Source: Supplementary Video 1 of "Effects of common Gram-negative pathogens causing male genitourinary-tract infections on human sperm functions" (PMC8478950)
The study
The authors mix whole human semen from normozoospermic men with live reference strains of several Gram-negative bacterial species, usually at 10 bacteria per sperm, for 1 or 3 h, and measure sperm motility, viability, mitochondrial oxidation, caspase activity and DNA fragmentation.

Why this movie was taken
It shows one semen sample after 3 h in vitro with Enterobacter cloacae ATCC 13047 at 37 °C, 5% CO2. It is a single phase contrast view (Nikon Eclipse Ci with heated stage, Leica MC170 HD camera), with no fluorescent marker; the colours carry no label information. Spermatozoa, with heads and tails, and bacteria are in the same field; the larger round bodies are not identified. The paper's title, authors and a legend are printed above the image and are not part of the recording. There is no untreated control panel, scale bar or clock, and the frame interval is not stated.

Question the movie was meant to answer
How do the spermatozoa and the bacteria look and behave in semen after incubation with this strain?

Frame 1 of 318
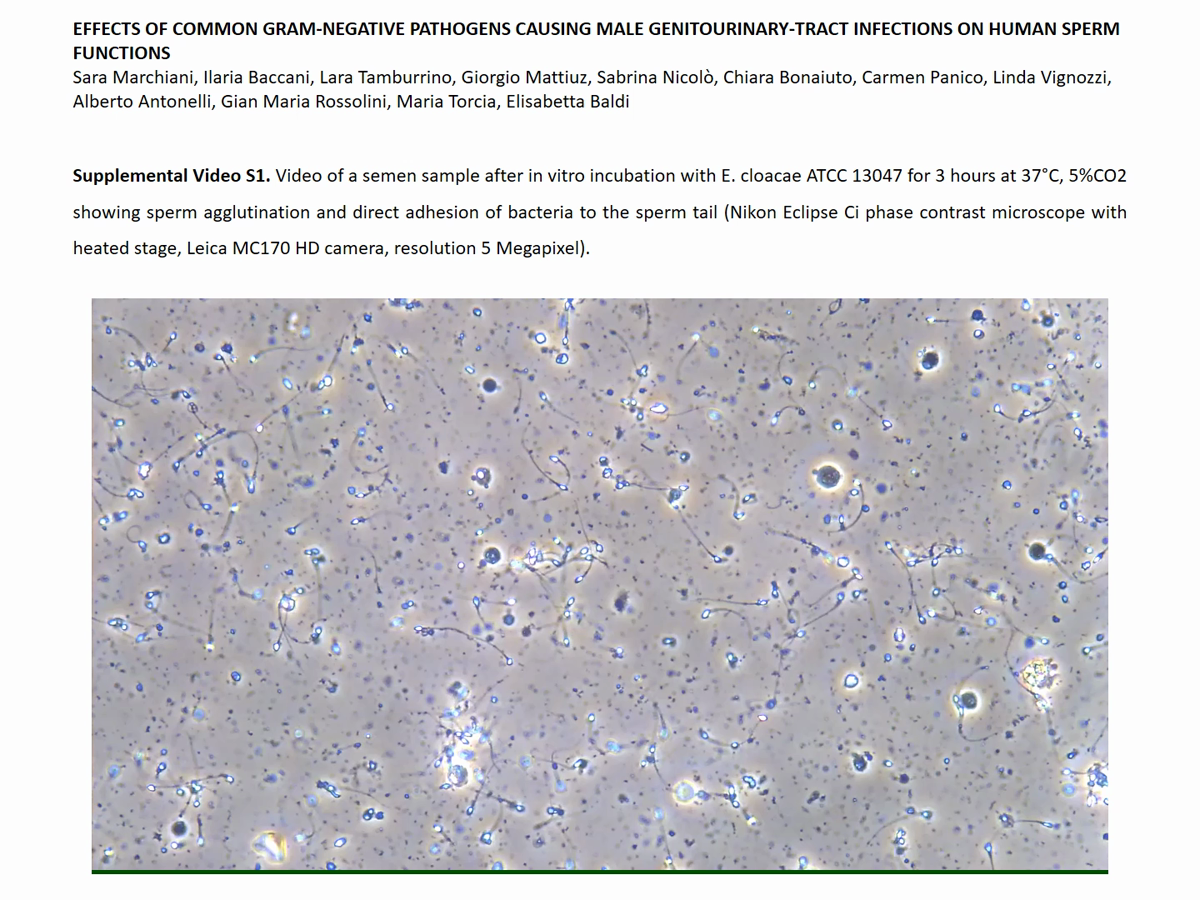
Human spermatozoa share this semen with live Enterobacter cloacae after three hours together. Each sperm carries a compact haploid nucleus in its head, a mitochondria-packed midpiece, and a long flagellum in which dynein motors slide microtubules past one another to produce a travelling bend. Ejaculated sperm normally swim as separate cells. E. cloacae is a rod that typically carries motility flagella and adhesive fimbriae, so it could load, tether or cross-link sperm, while its released products could impair sperm metabolism or membranes. The movie asks how the two cell types behave together.

The sperm are already partly gathered into groups: several heads and tails converge in loose tangles, and some cells lie against round bodies or granular clumps, though many remain single. Small dark particles crowd the fluid between them, most probably bacteria mixed with normal seminal particles, and some tails look studded with specks, which fits the adhesion named in the legend. The round bodies could be leukocytes or immature germ cells; phase contrast alone does not settle it. A still image cannot show whether flagella are beating or whether specks are truly attached rather than overlapping, and without an untreated sample the clumping cannot be assigned to the bacteria alone.

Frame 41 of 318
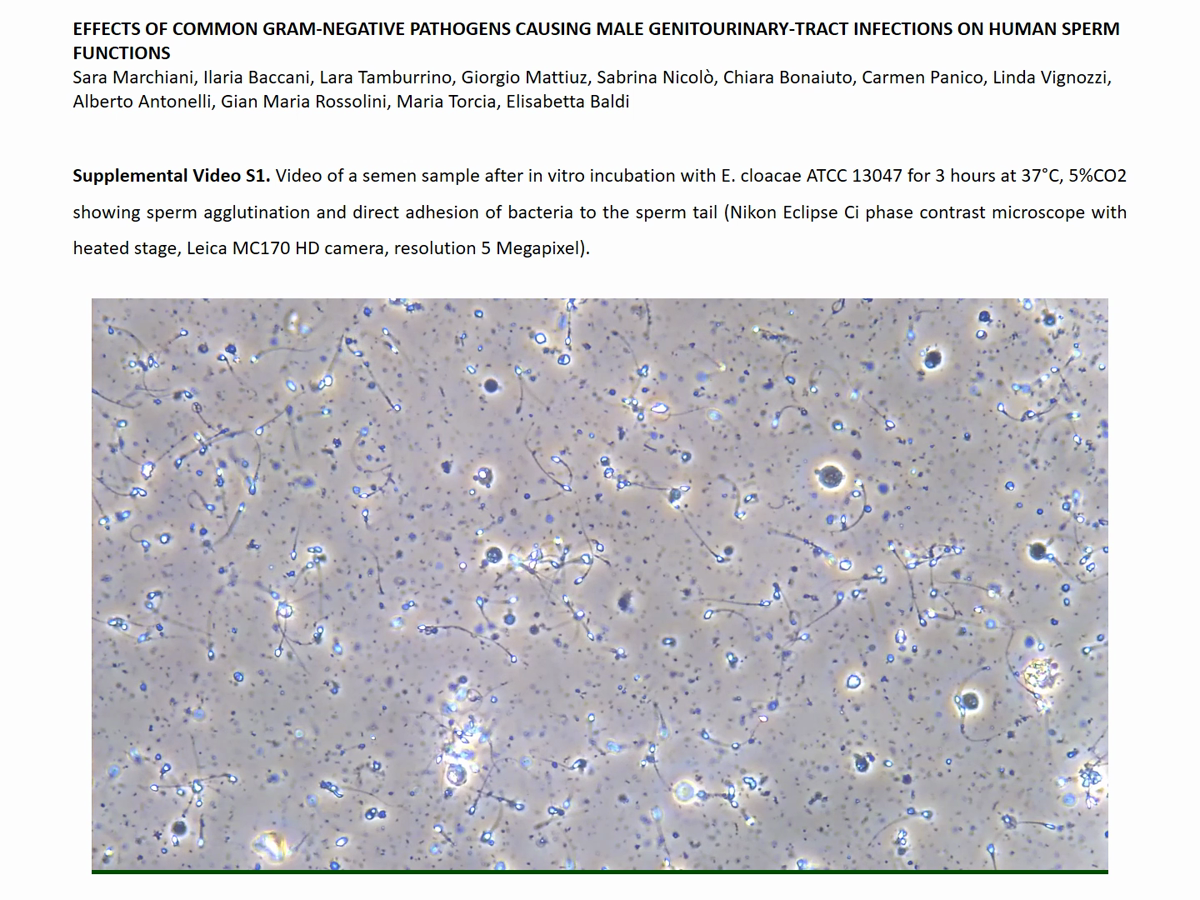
Most of these sperm make no net progress, but a minority still generate force, some of it spent on slow swimming. Heads and tails in the main tangles keep nearly the same neighbours. Within the tangle beside the dark round body, however, heads shift and the outer sperm change their angle without leaving. This is what motile cells held by an attachment would do: dynein still bends the flagellum, but the anchored cell pivots. Those cells therefore probably still have ATP, so tethering and loss of motility look like separate problems here.

Not every motile cell is anchored. Two sperm whose heads lie side by side, with a dark clump at their necks, advance together toward a neighbouring tangle with long straight tails. A pair like this is agglutination at its smallest scale, and it can still travel, probably because both flagella push the same way. On the left, single sperm swim near a cluster around a bright round body, and one nearing it tows a dark clump on its tail.

The many sperm that stay put could be immotile, dead or stuck to the glass. The round bodies shift slightly together, as fluid drift would carry them. Swimming by individual bacteria cannot be shown.

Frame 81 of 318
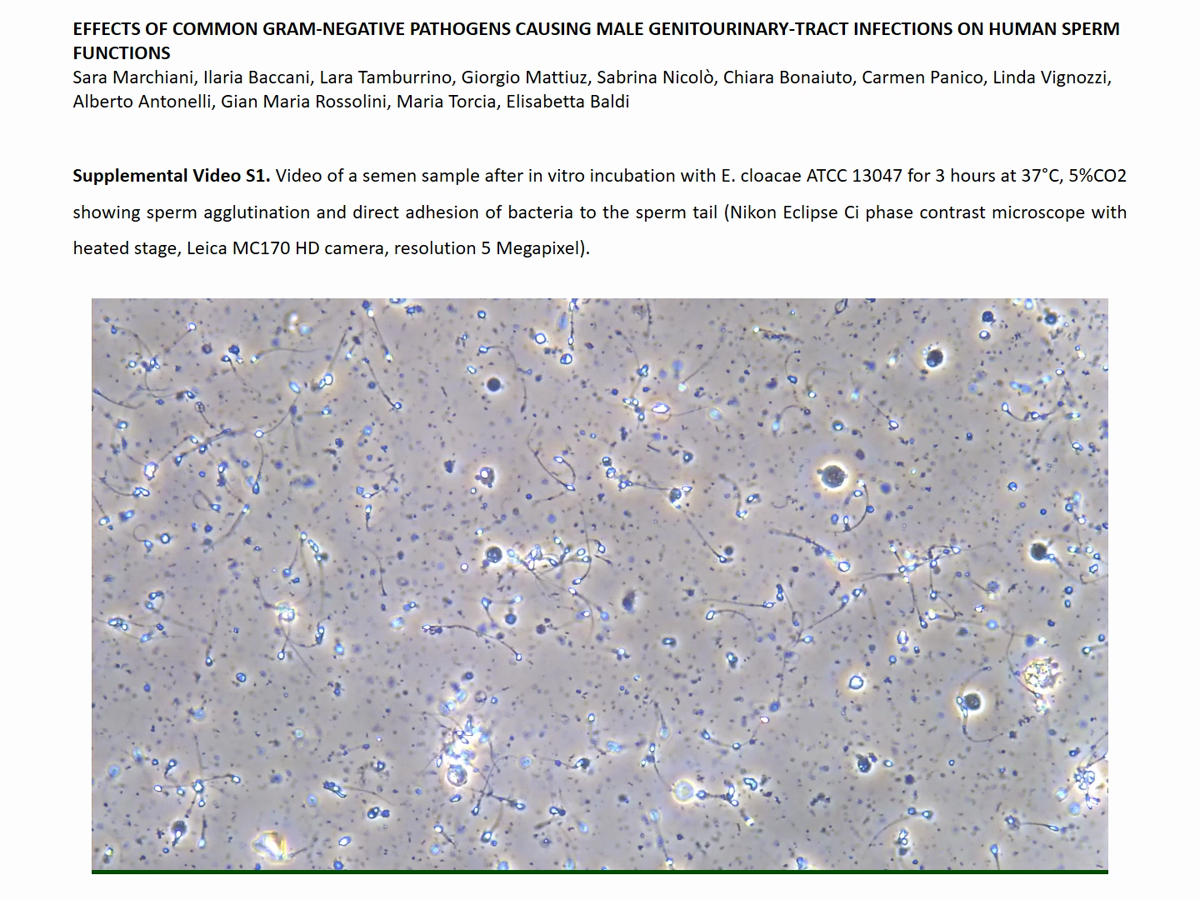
Swimming sperm now bring themselves into contact with the groups, while a few held cells keep straining inside them. The joined pair with the dark clump at its necks reaches the edge of the straight-tailed tangle by the end, its two tails trailing behind. On the left, the sperm towing a dark clump on its tail presses its head against the bright round body in its path. Progressive motility can therefore deliver cells, and the material stuck to them, to clusters; contact alone does not yet show capture.

Another single sperm on the left meets a small three-headed cluster and lies alongside it, its tail free.

The bright-headed sperm above the field's centre is not approaching the bright oval body beside it. It swims along a tight curve, with an out-of-focus round body keeping close to its head. That body may be attached and loading one side, or the head may be tethered so that thrust becomes turning.

In the central tangle beside the dark round body, heads rearrange and the outer sperm swing to several angles while the base stays put, as expected of powered cells on partial attachments. Most other sperm hold position.

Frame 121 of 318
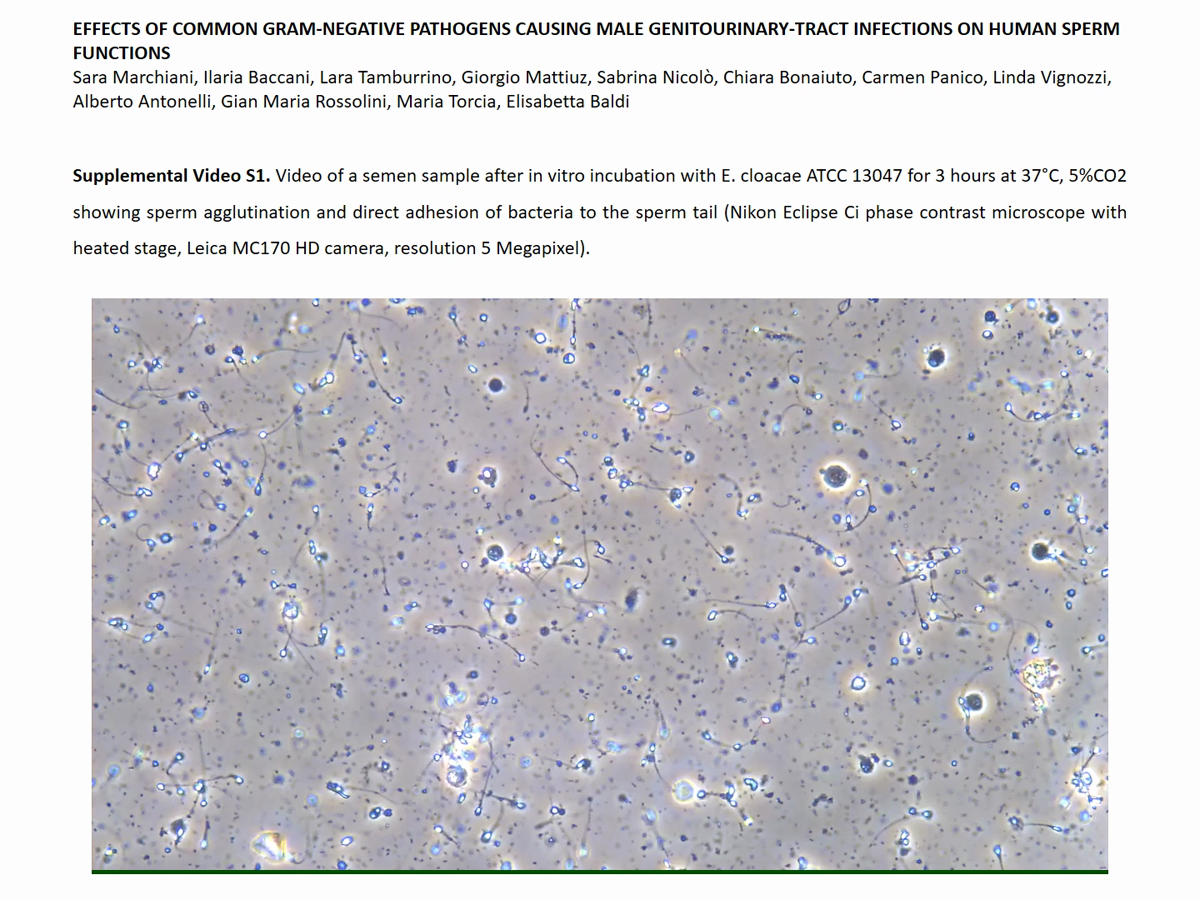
The joined pair is now pushing into the straight-tailed tangle, so a group is meeting motile newcomers rather than only holding old members. Its two heads swing together and apart against the framework while the dark clump stays at their necks and the tails beat behind. Repeated head swinging without change in the clump's place is good evidence that the clump is attached to both cells; bacteria, debris or both could form it.

Contact does not always hold. The single sperm that met the small three-headed cluster on the left slides along it and extends beyond the far side by the end. Near the right edge, a sperm carrying a second bright body along its tail comes up against a dark round body, where another sperm already lies.

The bright-headed sperm near the oval body remains distinct and curves away from it along its tight arc, so it was never recruited there.

In the central tangle heads keep shuffling, and an outer tail goes from straight to sharply curved. Changing curvature is better evidence than swinging alone for dynein-driven bending, which needs ATP. Most other sperm and clusters barely rearrange, probably because their members are weakly motile or immotile.

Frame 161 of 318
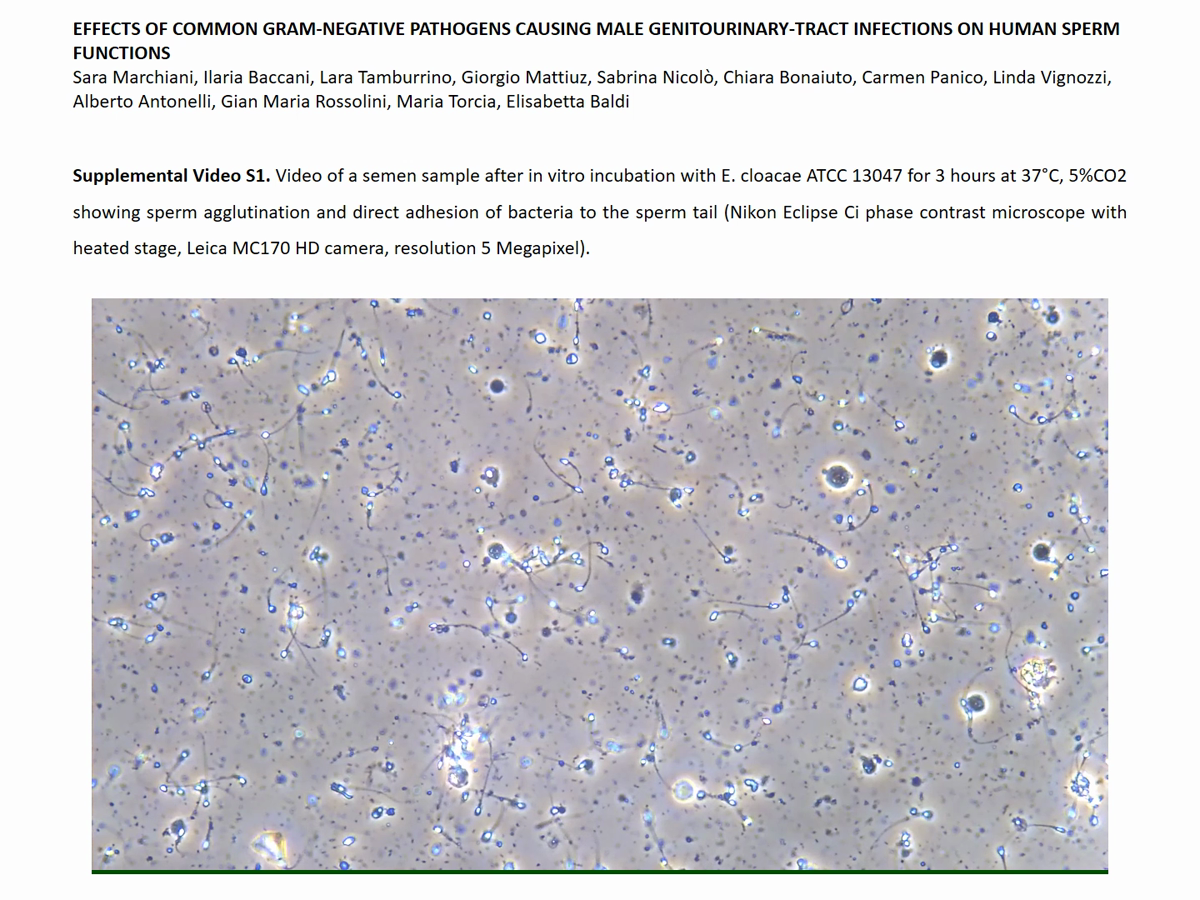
Some swimmers break off contact while others work deeper into groups, so adhesion here is selective or easily missed rather than universal. The single sperm on the left clears the three-headed cluster completely and swims on with its tail waving behind. That cluster keeps its own members, so the visitor was probably never firmly bound.

The joined pair moves the other way, into the straight-tailed tangle, its heads advancing from the near edge to the inside of the framework. The dark clump travels with the necks through all this swinging, which overlap in projection could not do.

Beyond the tangle, a sperm whose head sits against an out-of-focus round body keeps its place while bends run along its tail, turning it from nearly straight to hooked within a few frames. This is the clearest beating of a held cell: its dynein and ATP supply still work, but it gains no ground.

In the central tangle, the outer sperm again swing and recurve, and in the upper-left tangle heads near the apex pivot while surrounding cells stay put. At the right edge, the sperm with the second body on its tail turns beneath the dark round body. Most other sperm hold position.

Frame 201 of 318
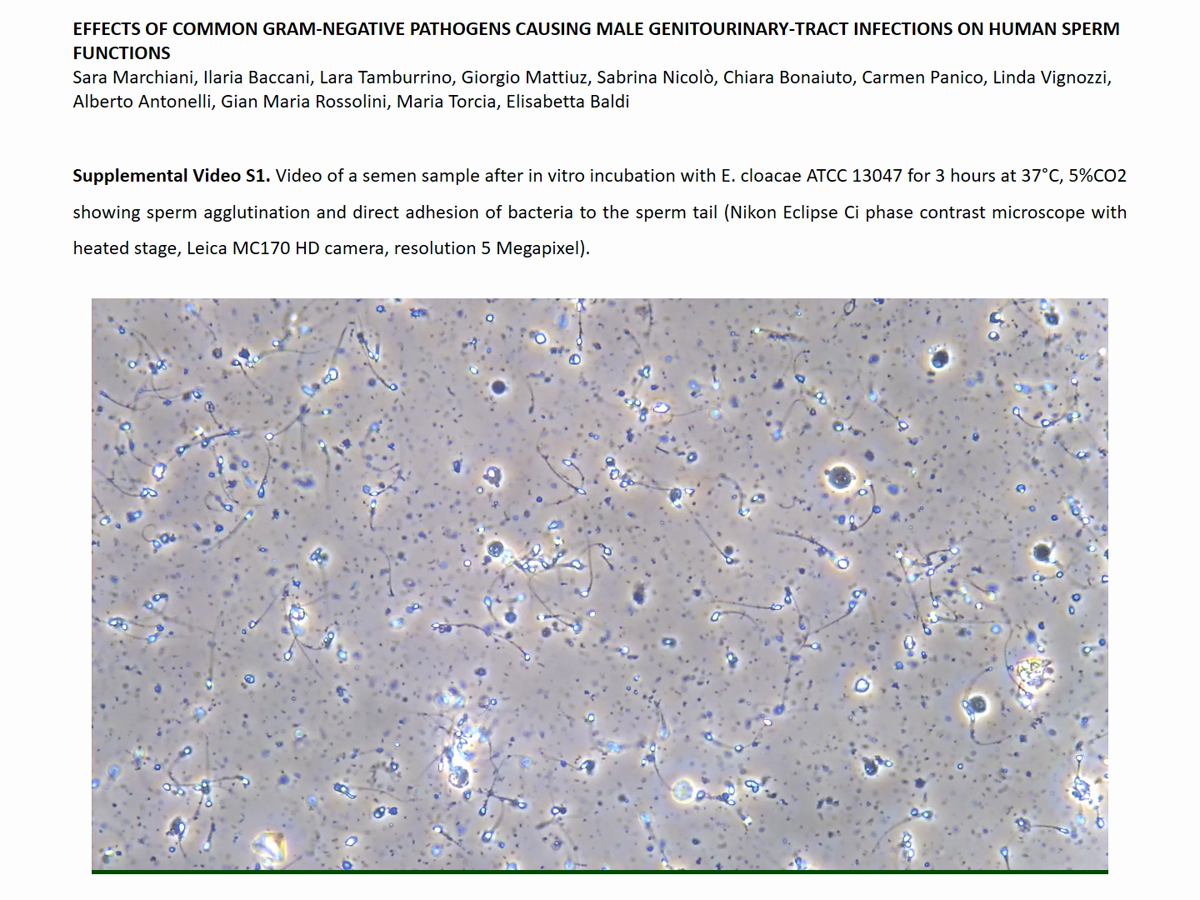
The joined pair has worked through the straight-tailed tangle and comes out on its loose side, so this framework hinders motile cells without always trapping them. Its two heads, which at the start overlap the inner tails, now lie beyond them, still side by side and swinging. The movement of heads in the lower tangle is therefore mainly that of this visiting pair, while the older tails keep their places.

A different kind of contact shows no activity. Next to the large granular clump, a sperm lies with its head on a dark round body and its tail curving freely away. The tail keeps its curve and its dark specks keep their places along it, while body and tail drift slowly together. This cell is held but apparently not beating, so it may be dead or out of ATP; its specks look attached and could be bacteria.

Other cells still swim. Near the right edge, the sperm with a second bright body on its tail ends clear of the dark round body it had met, still carrying the load. On the left, one sperm moves gradually away from the cluster around the bright round body. Most single sperm hold position, as before.

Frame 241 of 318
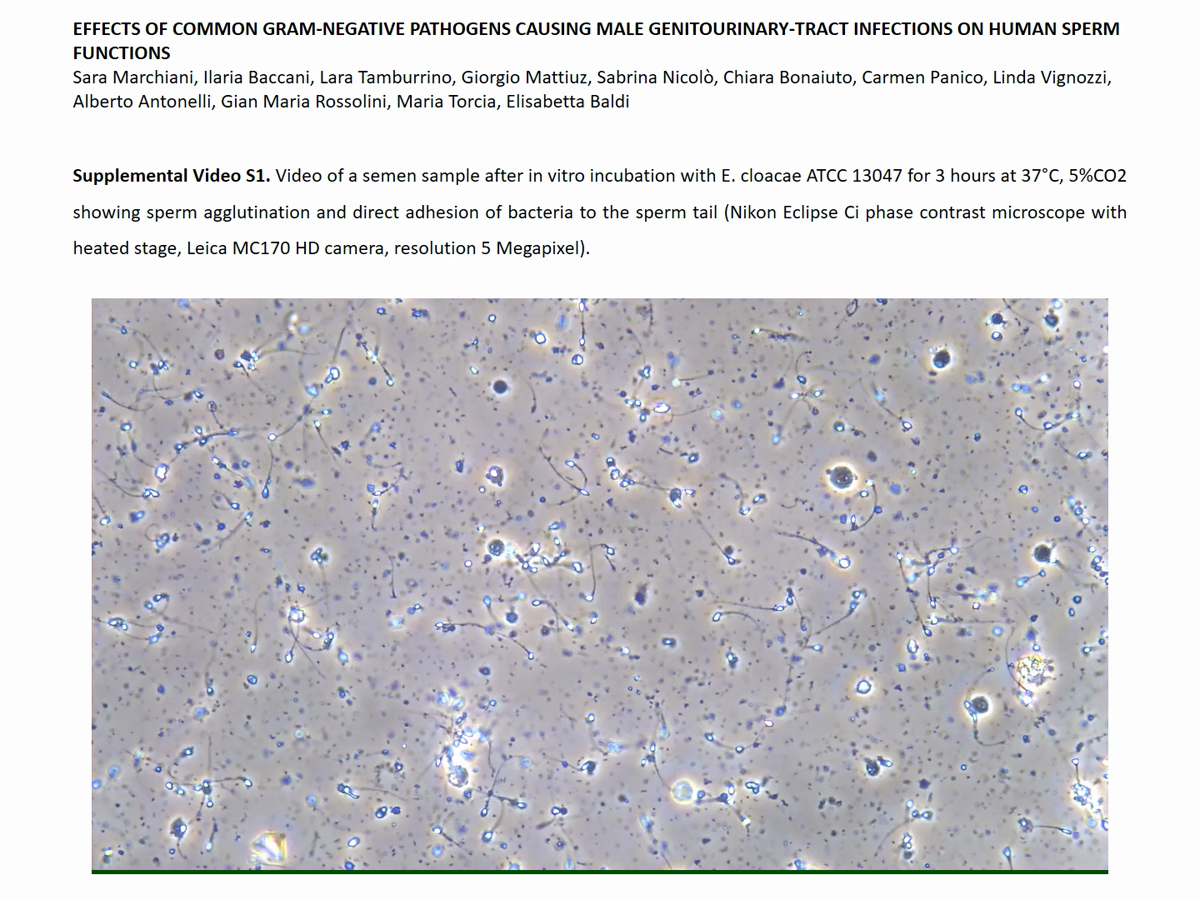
Progressive sperm and stuck sperm now lie side by side, and contact slows some swimmers while others pass. The joined pair moves away from the straight-tailed framework until its heads reach the beating sperm held at the out-of-focus body, and there its advance stops. Flagellar force is still visible in the swinging heads, so the stall points to a mechanical hold rather than power failure; the pair's own tails may also be caught behind it.

The head lying farther out, toward the dark round body, belongs to a separate sperm. It is the cell with a second bright body on its tail, swimming in from the right edge toward the tangle, so no member is detaching here.

Elsewhere, one swimmer above the tangle brushes against a held sperm and slides past. On the upper left, another reaches the small group around a dark body, and the sperm that left the three-headed cluster nears the upper group with its oval bodies. It has advanced roughly ten head lengths since leaving, a true displacement well beyond the general drift.

The sperm on the round body beside the granular clump keeps the same tail curve. Most other sperm do not progress.

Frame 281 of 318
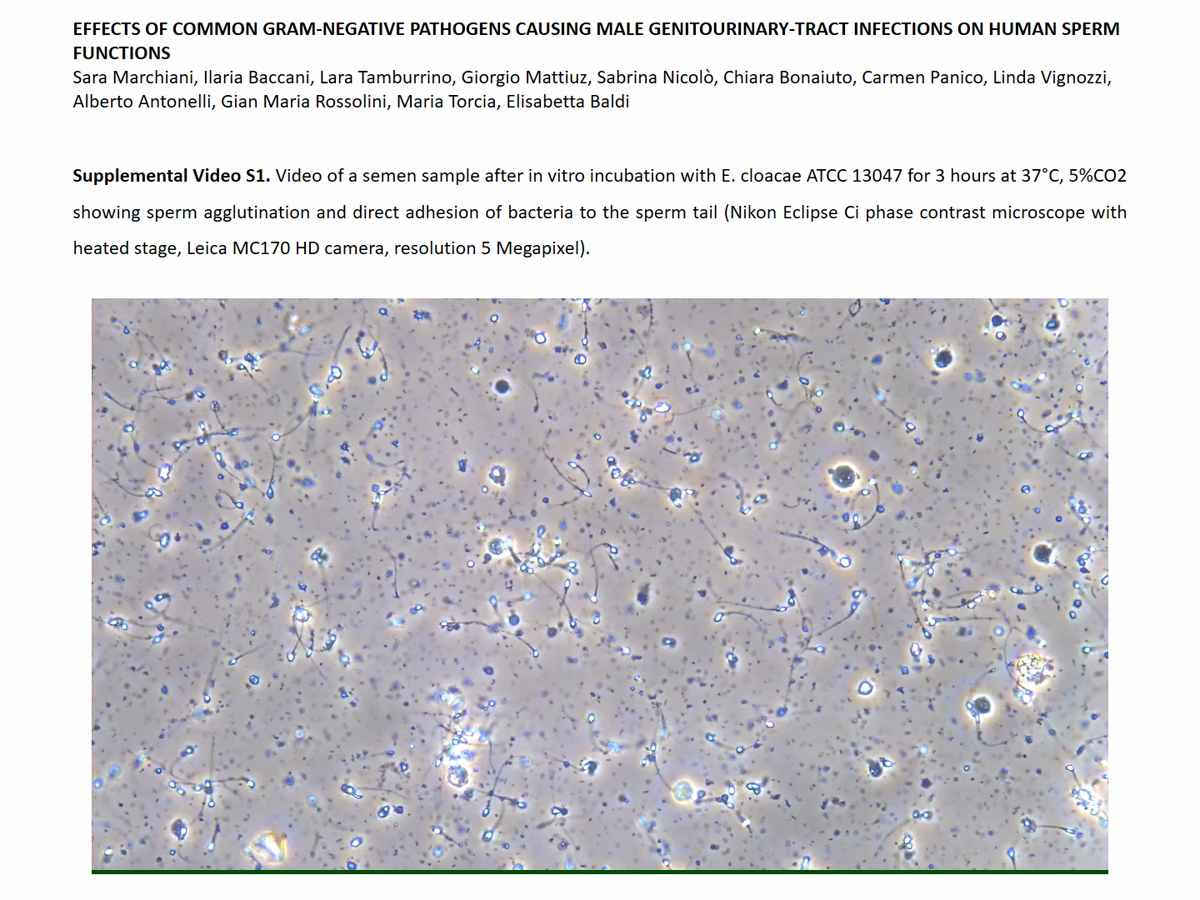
The tangle beside the granular clump has gained a working pair of cells that no longer advances. The joined pair stays next to the sperm held at the out-of-focus body, its heads swinging apart and together while its tails reach back toward the straight-tailed framework. What looks like a slanted row of heads is this pair lined up with the held sperm's head and a stationary bright body. The pair probably keeps its ATP and is stopped by contact ahead, entangled tails behind, or both.

A similar outcome appears on the left. The sperm that had pressed into the bright round body with a dark clump on its tail has passed beneath it and now hangs among the heads on the other side, so this cluster has gained a member, at least for now.

Other swimmers are not kept. On the upper left, a sperm crosses the group around a dark body and emerges beyond it, and another leaves the held sperm above the tangle. The sperm with a second body on its tail continues toward the straight-tailed tangle from the right.

The sperm on the round body still shows no beating. Most single sperm stay put, so agglutination cannot explain all the lack of progress.

